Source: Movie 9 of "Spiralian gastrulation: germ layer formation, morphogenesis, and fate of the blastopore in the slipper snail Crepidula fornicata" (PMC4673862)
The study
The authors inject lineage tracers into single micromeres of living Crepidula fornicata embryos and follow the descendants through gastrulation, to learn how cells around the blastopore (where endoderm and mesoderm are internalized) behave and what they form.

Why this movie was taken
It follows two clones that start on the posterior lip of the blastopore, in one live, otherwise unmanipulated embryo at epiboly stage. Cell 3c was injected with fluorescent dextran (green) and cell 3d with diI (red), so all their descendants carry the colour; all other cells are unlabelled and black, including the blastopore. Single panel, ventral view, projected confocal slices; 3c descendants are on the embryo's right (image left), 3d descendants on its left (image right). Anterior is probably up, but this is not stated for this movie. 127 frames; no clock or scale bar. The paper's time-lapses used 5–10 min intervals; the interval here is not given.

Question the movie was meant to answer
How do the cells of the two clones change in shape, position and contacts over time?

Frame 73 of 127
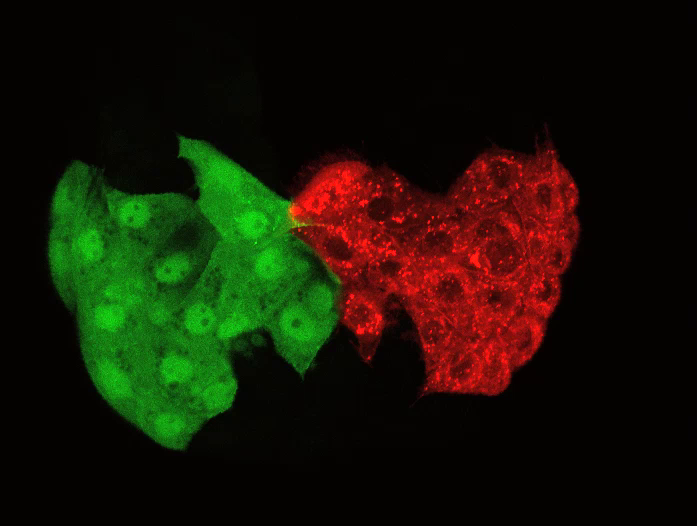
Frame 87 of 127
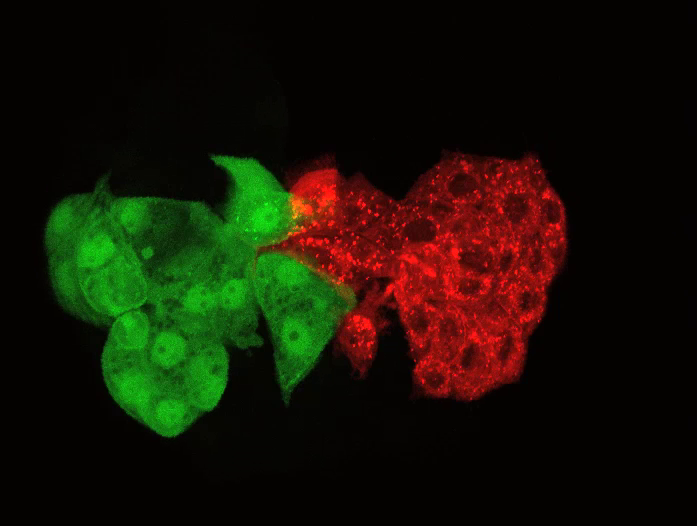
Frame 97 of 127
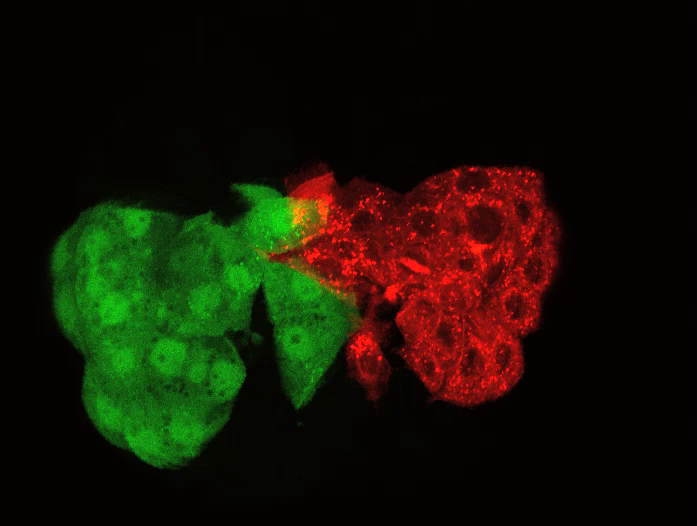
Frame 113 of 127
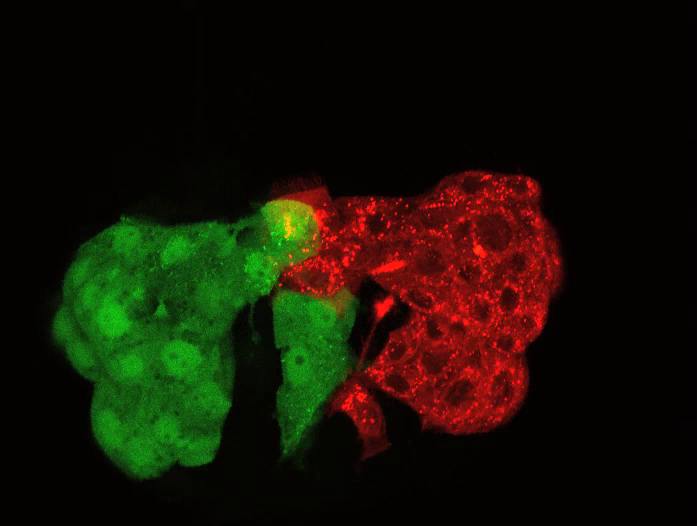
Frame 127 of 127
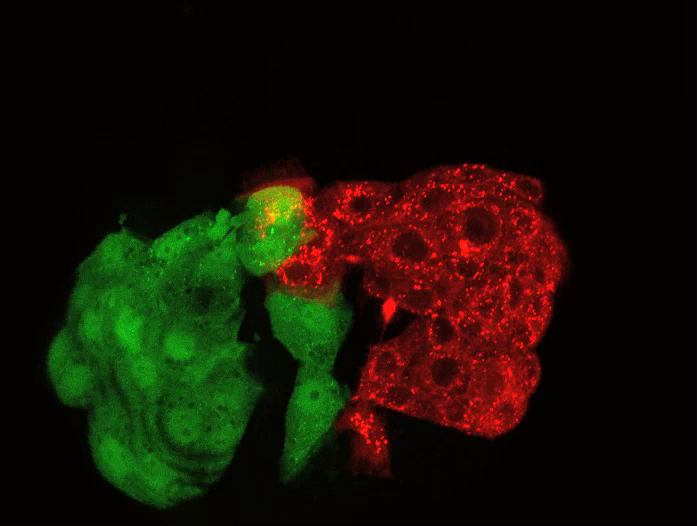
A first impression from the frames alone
A 3d cell wedges through 3c, splitting only one of the two clones. Seen: after about 60 frames of a stable boundary, a pointed 3d process enters 3c (76-87). It blunts into a broad cell front by 105-113, leaving 3c as an anterior oval, a midline column and a lateral patch. Most of 3d stays one patch. Established: 3c2 and 3d2 descendants intercalate across the midline at the posterior lip. Inference: the near mirror-image clones exchange neighbours asymmetrically, with 3d actively inserting and 3c yielding. This may be a fixed left-right or D-quadrant difference, or chance in one embryo.

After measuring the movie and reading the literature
Left and right lip cells interleave while zippering
As the back edge of one snail embryo's blastopore zips shut, a left-side cell pushes between two right-side cells while right-side cells push between two left-side cells, so both groups are split, as the source paper's own figure shows.

In the slipper snail the posterior lip of the blastopore is closed by two short rows of cells, four from 3c on the right and four from 3d on the left. The first reader saw a red 3d cell push into green 3c and concluded that one clone invades and splits the other. Depth and force could not be tested, so what follows is about position, not cause.

The push is real in this embryo. A thin red process enters green at about frames 73-79, forks at 84-88 and becomes a cell front by 105-113. Its tip moves left from x=305 to 240 while the adjoining green nucleus moves right from 268 to 303, so it is not drift. In the body of the wedge green drops to 15-42, near the bleed level, which fits insertion in the plane of the sheet. At the fine tip green stays at 58-96, so there over- or underlap is open.

The one-sided claim fails. Green protrusions enter red, and green midline cells come between two red cells. The red cell 3d221 moves about 110 pixels posteriorly, away from its clone, although at the lowest threshold it stays joined by a thread. Equally, the anterior green oval never separates in a mask. A detached posterior 3d cell is seen in 3 of 4 double-labelled images; Fig. 12Z is unclear.

The source paper already explains the event. Its text describes filopodial contact, convergence and intercalation and cites this movie. Fig. 12P-R marks this protrusion with arrows, and Fig. 12U places 3d222 between 3c212 and 3c222.

Fixed or chance? With dyes swapped, Fig. 12X, 12Z and 10N show 3d in front of 3c222. Including the movie that is 4 of 4 images, at least 3 embryos, all chosen for display. Fig. 16e draws the same order. Against it: the expected gap in 3c-only embryos is clear in three but not in Fig. 10H or 10I-J, and the terminal cells are drawn in another order in Fig. 16d than the movie ends with. Three of three could be luck. The passages I read do not comment on the order, and I found no other paper that does.

Verdict: a real rearrangement, reported and illustrated by the authors; 'only one clone splits' is wrong; a possible regular left-before-right order of one cell pair is a modest, drawn but undiscussed remainder.

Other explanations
1. 3d active, 3c merely yields (about 5 percent). For: the red process is the most conspicuous. Against: green processes go the opposite way and 3d221 is displaced. Force was not tested in either direction, so yielding by some 3c cells is not excluded.
2. Sliding over or under an intact green sheet (about 5 percent for the cell body; open for the fine tip). For: yellow overlap grows anteriorly, and green stays at 58-96 at the tip at x=270. Against: near-bleed green in the wedge body. No depth data.
3. Dye artefact: diI shows fine membrane processes better than cytosolic dextran, so it may exaggerate the apparent one-sidedness. It does not explain the cell order, which is the same with dyes swapped in 3 of 3 images.
4. Order is chance (about 30 percent). For: at least 3 embryos only, selected for display; if each order were equally likely, 3 of 3 the same way would occur in 1 of 4 cases. In 3c-only embryos the expected gap is clear in three (Movie 10/Fig. 12W, Fig. 10K, 10M) but not clear in 10H or 10I-J, where the column looks nearly continuous. Against: no scorable image shows the reverse, and Fig. 16e draws this order.

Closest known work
Nearest: PMC4673862 (opened; the source): same event, same movie, cells named, arrows on the protrusion. Left over: it does not, in the passages read, state that 3d222 lies in front of 3c222 as a regular asymmetry.
PMC5603038 (opened at matching passages): Crepidula, 2017; restates zippering and intercalation across the midline, nothing on order or side in those passages.
PMC5104510 (opened at matching passages): spiralian left-right asymmetry through nodal and Pitx; no such midline intercalation in the passages read.
PMC3724503 (abstract opening only, not opened): 4d lineage, different.
Chan and Lambert on Ilyanassa and Woltereck's Polygordius 'zig-zag' seam are cited by the source as likely similar; I read neither.

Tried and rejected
Connected components split green late (frame 121) and never free the anterior oval. The leftmost-red-pixel measure holds only to about frame 111, then jumps to the anterior overlap. Tracking of the dark 3d222 nucleus failed. Movies 3 and 4 cannot show midline order because of out-of-focus actin glow. Literature searches for a fixed midline order in gastropods found nothing. Not possible here: depth test, force test, a count over unselected embryos.

